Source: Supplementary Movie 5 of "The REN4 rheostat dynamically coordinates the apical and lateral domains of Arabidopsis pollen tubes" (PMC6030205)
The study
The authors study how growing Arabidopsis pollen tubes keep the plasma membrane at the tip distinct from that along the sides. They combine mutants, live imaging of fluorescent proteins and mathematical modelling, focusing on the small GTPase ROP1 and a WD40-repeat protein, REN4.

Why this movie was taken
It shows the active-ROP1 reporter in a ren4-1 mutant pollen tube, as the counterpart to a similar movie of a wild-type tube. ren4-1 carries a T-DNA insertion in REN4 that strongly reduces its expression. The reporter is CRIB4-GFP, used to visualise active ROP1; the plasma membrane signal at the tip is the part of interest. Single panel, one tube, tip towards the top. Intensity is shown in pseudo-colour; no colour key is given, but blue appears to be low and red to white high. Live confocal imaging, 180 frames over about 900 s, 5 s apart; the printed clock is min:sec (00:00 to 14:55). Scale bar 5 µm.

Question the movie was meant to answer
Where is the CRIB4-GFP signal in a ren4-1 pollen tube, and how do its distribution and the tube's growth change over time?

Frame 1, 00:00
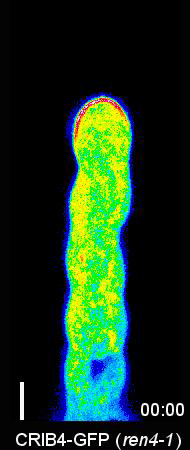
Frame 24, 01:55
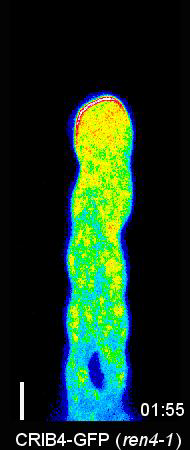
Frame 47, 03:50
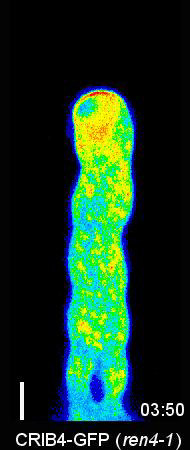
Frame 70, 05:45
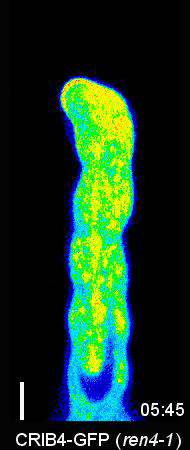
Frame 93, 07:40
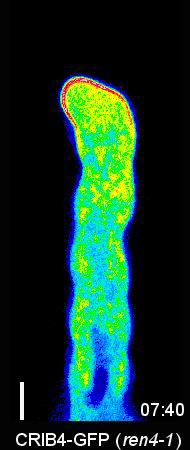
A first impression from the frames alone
The active-ROP1 cap switches every 15–20 s between a single apical band and two flank arms while the tube hardly grows. The frame-by-frame notes show the apex dimming while the arms on the shoulders stay bright or brighten, then the apical band re-forming. The period is about 20 s here and about 16 s in frames 145–180. The cap changes shape, not only strength, so active ROP1 may travel outward, or the apex may be inhibited locally while the flanks are released. Growth is near zero, so the rhythm cannot simply be read from tip advance. The pace resembles the 17 ± 5 s calcium spikes reported for non-growing tubes (PMC5853864), but calcium is not imaged. ROP1 may be driven by a calcium rhythm or form its own fast feedback loop. The notes report no equally regular cycle in one wild-type tube, so a link to REN4 is only a guess.

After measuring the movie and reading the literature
Active-ROP1 pulses spread outward in two tubes
In two of three filmed pollen tubes, while growth was slow or nearly stopped, a growth-directing signal lit up at the very tip every 7 to 23 seconds and then appeared on the shoulders as the centre dimmed; one tube was the REN4-deficient mutant and the other carried tagged REN4.

A pollen tube grows at its tip, where active ROP1 marks a cap of membrane. In this REN4-deficient tube the cap repeatedly forms at the apex, gives way to two shoulder arms, and re-forms, while the tip advances 0.04 um in two minutes. Apex peaks fall at frames 2, 6, 11 and 15, and in 4 of 4 cycles both flanks peak 5-10 s later. The fitted period is 22.9 s, a little longer than the first reader said. A second train at 15-16 s closes the movie, sampled only three times per cycle. The observation is confirmed.

Not everything agrees. Two of four windows lack the fast train, including frames 80-115 when growth was also slow, so slow growth is not enough. The early p value is weak; the late train carries some correlation with edge sharpness and tube area. Against a pure focus effect, apex and flanks move oppositely, lags depend on position, and the membrane still oscillates after the cytoplasm is subtracted.

Movie 2 samples the same reporter every second, in a tube carrying REN4-RFP and growing about six times slower than at the start. It has 16 apical peaks between 63 and 220 s, 7-15 s apart. Averaged lags rise from 0 at the apex to 5 s at both edges. Pulse by pulse, 5 of 10 trail on both sides and 9 of 10 on at least one; 5 of 20 lags point the wrong way at the window edge. Shank brightness varies 1-2%, mostly opposite to the apex. Wild-type Movie 4 shows no steady train, but 5 s frames could hide one.

So the effect is seen in 2 of 3 tubes. That it is not exclusive to the mutant rests on one tube. Travel is favoured over standing alternation but not proven for the mutant. Cause is untested: the pace resembles calcium spikes of 17.2 s in arrested tubes, yet no calcium was imaged, and growth-rate changes lead the pulses by 3 s in Movie 2.

The source paper plots these pixels: Supplementary Fig. 4d has stripes, Fig. 3d is beaded and Fig. 6d models a related alternation. The passages read describe only slower changes. Oscillating ROP is long known by title, and that paper could not be opened. What may be new is the seconds-scale period with delayed flanks, in two tubes. Next: 1 s imaging of many wild-type and mutant tubes with a red calcium sensor.

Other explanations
1. Focus or whole-cell brightness (about 0.05). For: late halo width -0.56, area -0.38, shank width +0.49; in Movie 2 shank GFP r=-0.22 and shank RFP r=-0.40 at lag 0, and apical RFP varies with GFP at lag 0. Against: apex and flanks are opposite, lag depends on position, Movie 2 shank varies 1-2% against 24% at the apex and in the opposite sense.
2. Aliasing at 5 s (about 0.07 early, 0.15 late). For: Movie 2 pulses at 7-15 s, and a 7.5 s rhythm would alias to 15 s and reverse apparent direction. Against: outward lags at 1 s in Movie 2.
3. Standing alternation of apex and flanks (about 0.3). For: amplitude nodes (-34 px early, +22 px late) and flanks near antiphase. Against: graded lags and slanted bands at 1 s.
4. Cytosolic signal leaking into the membrane sample (about 0.07 as sole cause). For: sub-membrane r=0.72 early, 0.70 late, 0.94 in Movie 2. Against: membrane swing is larger (0.075 v 0.022 early) and survives subtraction.
5. Loss of REN4 creates the rhythm (about 0.2). For: plain wild-type tube lacks a steady train. Against: 1 tube with REN4-RFP has it. A slower pace in the mutant (15-23 v 7-15 s) is one tube each.
6. Growth drives the pulses. For: in Movie 2 growth-rate fluctuation precedes the apex by 3 s (r=0.79), and edge and brightness covary in the mutant. Against: early net advance is 0.04 um; edge position depends on brightness. Not excluded in Movie 2.

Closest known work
Nearest opened: PMC6030205 (source): stripes plotted, slow spreading described, alternation modelled. Left as new: the measured seconds-scale period and apex-to-flank delay.
PMC5853864 (opened by keyword): calcium spikes 17.2 +/- 5.0 s in non-growing Arabidopsis tubes, slowing with time; same pace and state, different molecule, no ROP map.
PMC5698331 (opened by keyword): CRIB4-GFP distribution, exocytosis-ROP1-REN1 model, cap shift in guidance; no seconds-scale pulses in the passages seen.
PMC6092427 (abstract only): lily growth oscillator, about 39 s.
Hwang et al. 2005 (title only, in a check's references; a check failed to open it): ROP activation oscillates ahead of growth; whether it shows lateral travel is unknown to me and could remove the novelty.

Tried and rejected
Focus or whole-cell brightness: rejected as sole cause, with late correlations that count for it listed. Duplicate frames: none in the main movie. Wild-type Movie 4: kept as a weak negative, because 5 s sampling cannot resolve 7-10 s pulses. REN4-RFP timing (lag 0-2 s): not interpreted, as bleed-through was not excluded. Automatic Movie 2 scale bar: failed, label included. First Movie 2 run failed for memory, redone in a check. Correction to my first draft: 6 of 20, not 4, lags hit the window edge; and shank and area correlations are not all near zero.

